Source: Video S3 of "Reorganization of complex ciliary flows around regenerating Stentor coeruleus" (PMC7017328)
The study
The authors make single-celled Stentor coeruleus shed the membranellar band, the band of long oral cilia fused into plates (membranelles), with a 2-3 min shock in 10% sucrose. They then follow cells regrowing the band, measuring ciliary beating and the surrounding flow.

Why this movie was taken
It is a high-speed recording of a live cell about 8.5 h after the shock; full regeneration takes about 8-10 h. Cells were held on poly-D-lysine-treated glass. Single greyscale transmitted-light panel (the paper mentions brightfield and DIC; which was used here is not stated), no fluorescent marker. The printed clock runs from 0 to 496 msec, about 3.3 ms per frame; the paper gives acquisition at 1 kHz. No scale bar is seen. Short body cilia also cover the cell, and no label in the frames tells them from oral cilia.

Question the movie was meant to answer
How do the oral cilia beat at this time after shedding, and how is the beating of neighbouring membranelles related in space and time?

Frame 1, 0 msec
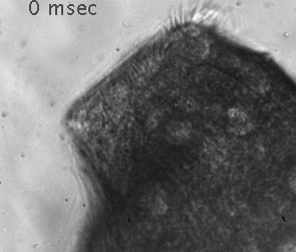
Stentor coeruleus is a single giant cell that feeds and swims with its membranellar band, a row of ciliary plates around the anterior end. Each membranelle is a few short rows of long cilia that beat as one unit. Dynein motors bend the cilia, and in intact cells neighbouring plates beat slightly out of step, so metachronal waves run along the band and drive water toward the mouth. Sucrose shock sheds these cilia, and the cell then builds a new band from newly assembled basal bodies. At about 8.5 h the rebuilding should be nearly finished, so the movie asks whether the new plates beat fully and in coordination.

The cell already carries long cilia. A tuft fans out from one corner, with upright, separate shafts next to strongly leaning ones, as expected if neighbours are at different beat phases. Regular fine stripes continue from it just inside the adjoining straight edge and are probably successive membranelles seen over the cell body. Long, fine cilia also lie along the concave flank, but whether they are oral or body cilia is unclear. The dense, granular cytoplasm holds paler rounded bodies, possibly vacuoles, and hides much of the band. A single frame cannot show beat frequency, wave direction or coordination.

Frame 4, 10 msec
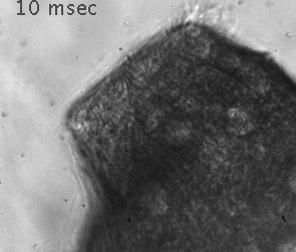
The regenerating band is already beating, and neighbouring plates appear to be coordinated. Along the edge next to the tuft, the zone of crowded, curved cilia shifts step by step away from the tuft. A short projection emerges at the cell margin by 3 msec and then slides the same way, while the vacuoles stay still, so cilia are moving and not the cell. This looks like a metachronal wave, with each membranelle reaching a given stroke phase just after its neighbour, probably through hydrodynamic coupling, links at the ciliary bases, or both. In the tuft, the upright shafts have swung over or left view by 10 msec.

Suspended particles just off this edge drift toward the tuft, so the plates may push water opposite to the way the phase pattern travels. Cilia on the concave flank barely change. Because the stripes shift and bend, they are better read as beating shafts than as fixed plate bases. The interval is too short to give beat frequency.

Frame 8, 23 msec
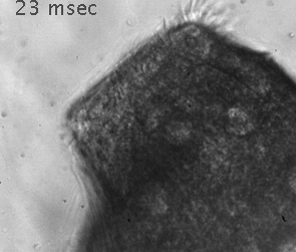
The band is sending a second metachronal wave after the first, so coordination extends over many neighbouring membranelles. Beside the tuft, a fresh projection rises from the margin at 13 msec, becomes two or three shafts and then creeps away from the tuft, as the earlier projection had, while that one fades. Farther along, a second group of curved cilia sharpens between the first group and the tuft, so two groups at similar stroke phase are present at once, probably about one metachronal wavelength apart.

The tuft again bears upright, separate shafts by 20-23 msec. They stand farther back round the tuft than those at 0 msec, so they are probably different plates carrying the next crest toward the edge, and they do not yet give the beat period.

A suspended particle speeds up toward the tuft and the margin, then is lost, supporting water transport opposite to the wave. It surges while shafts seen just inside this part of the margin also sweep toward the tuft, so that sweep may be their power stroke. Particles beside the concave flank move far less, so fast flow probably stays close to the active plates. Short cilia also flick at the far corner.

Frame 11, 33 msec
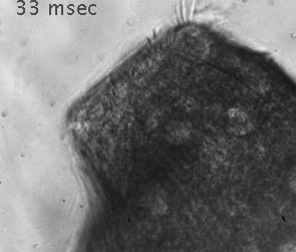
The rebuilt band keeps passing its metachronal wave from plate to plate. Along the edge beside the tuft, the projecting shaft moves farther from the tuft, and by 33 msec a second shaft has risen ahead of it while the first is still up. Neighbouring membranelles thus seem to enter the same stroke phase in turn, a few milliseconds apart. The curved group seen over the cell body advances the same way, although the one farther along loses definition.

In the tuft, the fan gives way by 30-33 msec to a few thick, nearly parallel upright shafts, closer to this edge than those at 20-23 msec, while cilia on the far side stay strongly leaned. Each thick shaft is probably a whole membranelle seen edge-on, its cilia bending together. The next crest therefore seems to travel through the tuft before it reaches the edge.

Short shafts at the far corner disappear by 30 msec. The fine cilia on the upper concave flank hardly change, but those on the lower flank shift faintly, so beating is not confined to the tuft and edge. Nearby particles drift only slightly, so strong pumping still looks local.

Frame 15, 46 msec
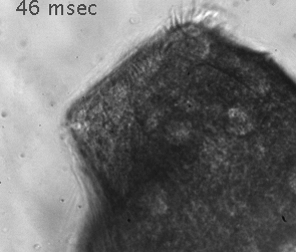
The membranellar band is completing its first full beat of the recording, carrying the old wave away from the tuft while a new one starts behind it. The two shafts at the margin move farther from the tuft by 36 msec; only a short stub remains at 40 msec and nothing distinct by 43 msec. These membranelles have probably bent back over the cell or out of the plane of focus.

The tuft's thick upright shafts lean and splay from 40 msec, and by 46 msec a comb of short shafts stands where the tuft meets this edge. This comb, with the curved shafts over the cell body, closely resembles the posture at 0 msec, so one beat probably takes about 46 msec (about 22 Hz), though this rests on a single repeat.

Over the cell body, a row of curved, parallel shafts sharpens by 43-46 msec, and darker arcs appear nearer the tuft. Their regular spacing suggests neighbouring plates bending alike, with small phase differences. Particles beside the concave flank drift only slightly, so strong pumping still looks local.

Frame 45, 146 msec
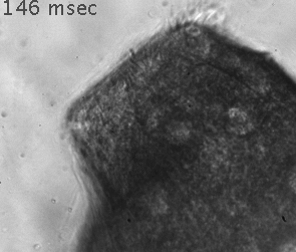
The rebuilt band along this edge keeps a steady, repeating rhythm, with each membranelle beating about once every 46-47 msec, or roughly 21.5 Hz. At 100 and 146 msec, a projecting shaft stands at the same place partway along the edge beside the tuft. Between these times a new shaft rises near the tuft by 106 msec and passes that posture from plate to plate, reaching this place by 146 msec. The comb seen by the tuft at 46 msec recurs at about 140 msec, two such periods later.

A new group of upright shafts already stands by the tuft as the older crest reaches mid-edge, about one wavelength ahead. Each plate follows its neighbour by about 6 msec, so one wavelength spans roughly seven or eight membranelles. This regular lag suggests well-established coupling, whether hydrodynamic or basal.

The cilia at the far corner do not share this clock: they flick near 27, 60, 100 and 140 msec, roughly every 40 msec, and so gain on the edge. Two particles beside the concave flank have moved slowly away from the cell, so weak flow reaches there. The cell body stays still.

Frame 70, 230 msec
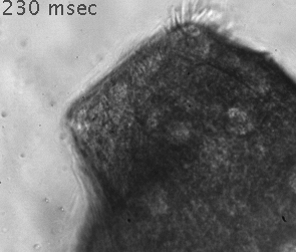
The rebuilt band is holding its rhythm and its wave: over nearly two more beats, neither the beat period nor the phase order of the membranelles visibly changes. A shaft stands mid-edge again at 193 msec, about 47 msec after the last, and the pattern at 183 msec, including the comb beside the tuft, recurs almost exactly at 230 msec. Four such combs since 46 msec keep the rate near 22 Hz.

At 200 msec a new crest rises by the tuft while the older one is still beyond mid-edge. Their spacing is about the distance a crest covers in one beat, as expected for a travelling wave with a constant phase lag between plates. Such regularity suggests mature dynein-driven beating and stable coupling, but does not separate hydrodynamic from basal links.

The two particles beside the concave flank drift farther outward, roughly ten times slower than the crest, while others stay put, perhaps stuck to the glass. Net flow there therefore remains weak.

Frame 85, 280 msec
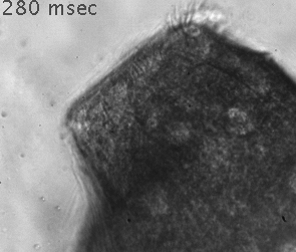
The rebuilt band along this edge simply repeats its beat and metachronal wave, with no pause, reversal or slipped phase in the 50 msec, which is just over one cycle. A membranelle shaft projects mid-edge at 240 msec and a fresh crest rises beside the tuft at 246 msec, each 46-47 msec after its last appearance. That crest then passes from plate to plate, nearing mid-edge by 273 msec. The tuft's thick upright plates return at 253-263 msec, and the comb and curved shafts at 280 msec nearly match those at 230 msec. The edge and the adjoining part of the tuft therefore keep a fixed phase relation, as expected if they belong to one coupled band. The far side of the tuft repeats less exactly, and the far corner flicks near 266 msec, about 40 msec after its last flick, still gaining on the edge.

In other ciliates, a rise in calcium can reverse or stop beating. Steady beating here suggests that calcium and the dyneins' ATP supply are stable, though neither is measured. The two particles beside the concave flank continue slowly outward, about ten times slower than the crest, so flow there is still weak.

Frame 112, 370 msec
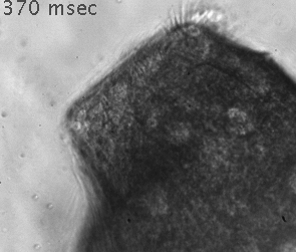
The rebuilt band along this edge is unchanged after two more beats. The comb beside the tuft recurs at 323 and 370 msec, so the seven periods since 46 msec average about 46 msec, keeping the rate near 21.5 Hz. Such a constant rate implies that dynein activity and coupling between these plates are steady, with no visible sign of fatigue.

The latest beat shows one membranelle after another taking up the wave. A new crest rises beside the tuft at 340 msec while the old one is far along the edge. The new crest then advances away from the tuft until 363 msec and loses definition by 370 msec.

Short cilia at the far corner flick out around 346-353 msec and withdraw by about 360 msec, near the edge phase at which they flicked at 23-27 msec. The match is not phase-locking: between these times the corner flicks about eight times while the edge beats only about seven, so the corner has gained a whole beat and come round again. The wave's common clock therefore seems to end at the corner, whether those cilia belong to the band or to the body. The two particles beside the concave flank still creep outward, about ten times slower than the crest, so pumping there remains weak.

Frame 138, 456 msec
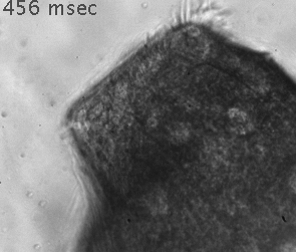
The regenerating band along this edge completes just under two more beats at the same pace and in the same order, so the different postures at 370 and 456 msec are phases of one cycle, not a change in the cell. The comb beside the tuft recurs at 416 msec, and the mid-edge posture of 410 msec returns at 456 msec, keeping the beat near 46 msec. A membranelle crest rises by the tuft at 433 msec, with the older crest still standing about a wavelength ahead, then passes from plate to plate to mid-edge by 456 msec.

Short cilia at the far corner swing out around 396-403 msec and again around 440-450 msec. These flicks come close to the edge's pace, whereas the earlier ones came about every 40 msec, so the corner beats irregularly and is at most loosely coupled to the wave. It may be a separate stretch of the band or body cilia stirred by its flow. The two particles beside the concave flank keep creeping outward, about ten times slower than the crest, so transport there remains weak.

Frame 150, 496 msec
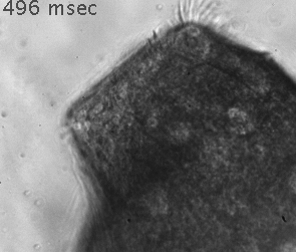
By the end of the movie the rebuilt band along this edge has kept one rhythm and one wave direction for more than ten beats, without a visible failure of coordination. The comb beside the tuft returns at about 463 msec, nine periods after 46 msec, again giving a 46 msec beat. The mid-edge crest passes from plate to plate away from the tuft until about 476-483 msec. A new crest has risen by the tuft by 483 msec, and at 496 msec it is just short of mid-edge, as expected slightly less than one beat later. The far corner and lower concave flank have meanwhile gained about one whole beat on the edge, so the cell runs more than one ciliary clock.

A suspended particle outside this edge drifts steadily toward the tuft, several times slower than the crest, again supporting water transport opposite to the wave. Published staging describes the first new cilia as beating without coordination, then in several short waves, with regeneration complete by about 8 h [PMC9371601]; one long, steady wave fits a late stage. This recording cannot show whether cilium length or the band itself is complete, nor whether coupling is hydrodynamic or basal.

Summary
Stentor's membranellar band pumps water because dynein motors bend each ciliary plate and neighbouring plates beat slightly out of step. About 8.5 h after shedding, this cell already carries long, beating cilia. By 10-23 msec, successive plates along the edge beside the tuft take up the same posture in turn, so a metachronal wave passes through the tuft and travels away from it along the edge. Each cycle lasts about 46-47 msec (21.5 Hz). Each plate follows its neighbour by about 6 msec, so one wavelength spans seven or eight membranelles. The edge looks nearly alike at 0 and 370 msec (eight cycles) and again at 33 and 496 msec (ten cycles). The cell itself does not move.

Along this edge no pause, reversal or loss of phase is visible up to 496 msec. The shared rhythm has limits: cilia at the far corner and on the lower concave flank repeat about every 42-43 msec on average, the corner irregularly, and gain about one beat on the edge during the movie. Suspended particles near the edge drift toward the tuft. Two beside the concave flank creep outward, about ten times slower than the crest. Stable dynein activity and coupling between plates are inferred, not measured.

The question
The movie answers this partly. For the visible edge the answer is clear: the oral cilia beat at about 21.5 Hz by the printed clock, and neighbouring plates follow one another with a steady phase lag. The wave's advance is clearest at 13-33 msec, 106-146 msec and 433-456 msec; its regularity shows in the matching pairs 0/370 and 33/496 msec. The adjoining part of the tuft shares this clock, but the far corner does not. In the companion recording of another cell at 6.5 h, the pattern repeats only about every 126 msec (8 Hz) over much of the band and less evenly elsewhere, so faster, more uniform beating probably develops between these stages.

The full stroke of a single plate remains unresolved, because cilia overlap and leave the focal plane. Oral and body cilia are not separated everywhere, and the whole band is not seen. One cell per time point and no intact cell leave open when coordination arose and whether it is fully restored.

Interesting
1. Particles beside the active edge move toward the tuft, against the wave, and one surges while nearby shafts also sweep toward the tuft. If that sweep is the power stroke, the wave is antiplectic, which could keep neighbouring plates apart during the stroke. Confidence is moderate: few particles were followed. Dense tracer beads with traced stroke shapes would test it.

2. The near side of the tuft repeats with the edge on every beat, but its far side repeats poorly and drifts by a fraction of a beat. Far-side plates may be less tightly coupled or still maturing. Confidence is low, as focus or overlap could explain it. Plate-by-plate phase tracking at several regeneration times and in intact cells would help.

3. The far corner flicks about eight times between 27 and 350 msec while the edge beats about seven, so similar phases at those two times are coincidence. The corner may be a separately beating stretch of band, like the several short waves described earlier in regeneration [PMC9371601], or body cilia with their own rate. Confidence that it is not locked to the edge is high, in its identity low. Basal-body labelling after imaging would identify it; raising viscosity while imaging would probe hydrodynamic coupling.

